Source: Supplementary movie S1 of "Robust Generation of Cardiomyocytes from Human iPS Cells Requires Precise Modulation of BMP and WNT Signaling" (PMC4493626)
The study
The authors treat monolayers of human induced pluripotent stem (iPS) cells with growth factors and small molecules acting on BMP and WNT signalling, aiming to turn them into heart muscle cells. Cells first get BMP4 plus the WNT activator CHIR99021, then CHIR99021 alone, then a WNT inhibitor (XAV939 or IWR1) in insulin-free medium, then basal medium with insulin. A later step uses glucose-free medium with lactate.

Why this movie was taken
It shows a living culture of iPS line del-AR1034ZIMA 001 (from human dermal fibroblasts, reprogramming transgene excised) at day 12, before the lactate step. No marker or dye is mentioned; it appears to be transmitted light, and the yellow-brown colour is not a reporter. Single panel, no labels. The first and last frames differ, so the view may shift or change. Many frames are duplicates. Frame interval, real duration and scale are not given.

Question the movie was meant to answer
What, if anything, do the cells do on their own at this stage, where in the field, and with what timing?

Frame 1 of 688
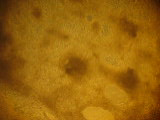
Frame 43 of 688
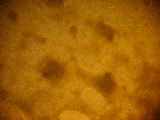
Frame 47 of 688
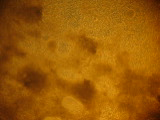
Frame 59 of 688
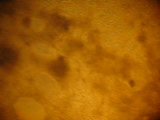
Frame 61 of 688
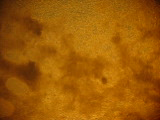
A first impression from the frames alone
Two beat intervals in one culture, each apparently kept when the area is revisited. Seen: the notes place shortening about every seven frames at the first site (1-73), with compatible spacing at the adjoining third site (475-519), but about every five to six frames at the second site on both visits (139-181, 393-435). Revisiting the faster area argues against a simple slowing or speeding of the whole culture. Established: coupled cardiomyocytes normally follow the fastest pacemaker. Inference: poor coupling or conduction block separates two areas, perhaps by non-muscle tissue or gaps. The areas never share a view, and duplicated frames make interval estimates coarse.

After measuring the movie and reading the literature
Two beat rates in one heart-cell dish
In one hand-panned film of beating stem-cell-derived heart tissue, one patch seen once shortens about every 7 film frames and another about every 5.2 frames on each of two visits; whether the cause is place, time or coarse sampling cannot be settled from this film.

A coupled sheet of heart cells normally follows its fastest pacemaker. The first reader proposed that this culture does not, with one area and its neighbour beating every seven frames and another every five to six.

What is missing comes first. The areas are never imaged together, site 1 is visited once, there are no timestamps, and the companion movie cannot be decoded. The available test for two rates in a single view failed at site 3. Cause is therefore untested.

Strain, rather than position, was measured so that stage movement largely drops out. Local tracking gives 6.97 frames at site 1 (29 of 29 images, one visit), and 5.18 and 5.24 at site 2 on 2 of 2 visits (23 of 25 and 17 of 30 images), each above its permutation null. The second visit is weaker: it fails in the whole-field window and in simple frame-to-frame strain (p = 0.09). Elsewhere, 15 of 17 windows outside sites 1 and 3 carry a significant rhythm of 4.9-5.6 frames. Site 1 is not pure: 52 of 171 strong patches peak nearer six frames.

Site 3 does not support the claim. Its slow line is below or barely above null, and one local template favours 5.31. Its motion repeats at 16 frames with four intervals of 6,10,6,10. That could be two responses to three beats, but a 5.33-frame rhythm sampled every two frames gives the same lines.

I put a true difference of place between sites 1 and 2 at about 50%. A dish that sped up after the opening frames and sampling alias are each about 20%, and uneven frame time 10%. At site 1, alias is disfavoured because the required fundamental is weak in two of three windows. Exposure is unlikely because brightness is nearly equal. Non-muscle cells are plausible, since this line was 82.4% troponin-positive, but no barrier or block was seen.

The source paper reports only spontaneous beating; its Figs 1-3 and Tables 1 and 3 show no beat timing. Intermittent loss of synchrony through fibroblasts and heterogeneous conduction in mixed monolayers are published, whereas a single leading pacemaker is the usual human-sheet result. At most this is one more example of a known behaviour. Timestamped full-rate video or calcium imaging spanning both areas would decide it.

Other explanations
(a) Sampling alias, about 20%. With 2.6-3.5 images per beat, the second harmonic of a 5.3-5.6-frame rhythm folds to 8-7 frames. A strict 5.33-frame rhythm sampled every 2 frames must repeat at 16 frames with lines at 16, 8 and 5.33, which is what site 3 shows. For: site 1's extra 5.8-frame line in frames 1-41. Against at site 1: the needed fundamental (f 0.178) holds only 6% and 13% in windows 17-63 and 33-79, though 25% in 1-47; tissue at 5.57 frames (345-391) lacks a dominant 7-frame line. Simulated single triangular twitches of 5.33-5.6 frames gave a false slow peak in 10-12% of runs; more complex waveforms were not simulated.
(b) Rate change in time, not place, about 20%. Site 1 was filmed only at the start, and the dish could have sped up then. The fast rhythm itself wanders between about 4.9 and 5.6 frames in significant windows. With site 3 not reliably slow, this is harder to reject than I first wrote.
(c) Uneven camera frame time, about 10%. Brightness is nearly equal at sites 1 and 2 (93.3; 94.6 and 94.3), against exposure-driven change, but no timestamps exist.
(d) Stage shake as the main cause: rejected; the measure is strain and gaps visibly change shape.

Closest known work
Nearest opened: PMC3123623 (passages read): cardiomyocytes with independent rhythms, joined through a fibroblast, synchronise but sometimes lose synchrony for under 30 beats. Same: rate mismatch across weak non-muscle coupling. Differs: few-cell chip network, not a human iPS sheet. What is left as new is only an example: two rates at two places in one day-12 human iPS culture, unproven in cause.
PMC5644204 (passages read): rat myocyte monolayers with human progenitor cells show heterogeneous conduction slowing, faster rhythm and more tachyarrhythmia (42.0 vs 5.4%). Differs: engineered co-culture; no two-rate patches in the passages read.
PMC5339708 (passages read): human pluripotent cardiomyocyte sheet on electrodes led by one small pacemaker group, map stable over 20 minutes, changing over days; the expected one-pacemaker state.
PMC12900431 (not opened, abstract opening only): entrainment and phase resetting in human iPS cardiomyocytes.
Established knowledge, not tested here: asynchronous areas and N:M block are familiar in poorly coupled cardiac cultures.

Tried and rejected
Two rates in one view: displacement maps suggested it (site 3 upper left ~5.3, rest ~8; site 2 lower right ~6.1), but the local-strain test at site 3 failed. Not claimed.
Site 3 at a steady seven frames: not supported.
Frame-to-frame strain alone: site 1 and first site-2 visit significant; second site-2 visit p = 0.09 and site 3 p = 0.125, not significant. Template tracking later supported the second visit, with 13 of 30 images dropped; this is a chosen region and method, so weaker than the first visit.
The r = 0.51 at lag 32 over 475-545 spans a change of view and is not evidence of more repeats at site 3.
'S3 lower' template: 93% of variance in one mode dominated by a slip at frame 519.
Real-time rates: not possible without timestamps. Eight literature searches or fewer reached only open papers, and none surfaced a report of these two rates.

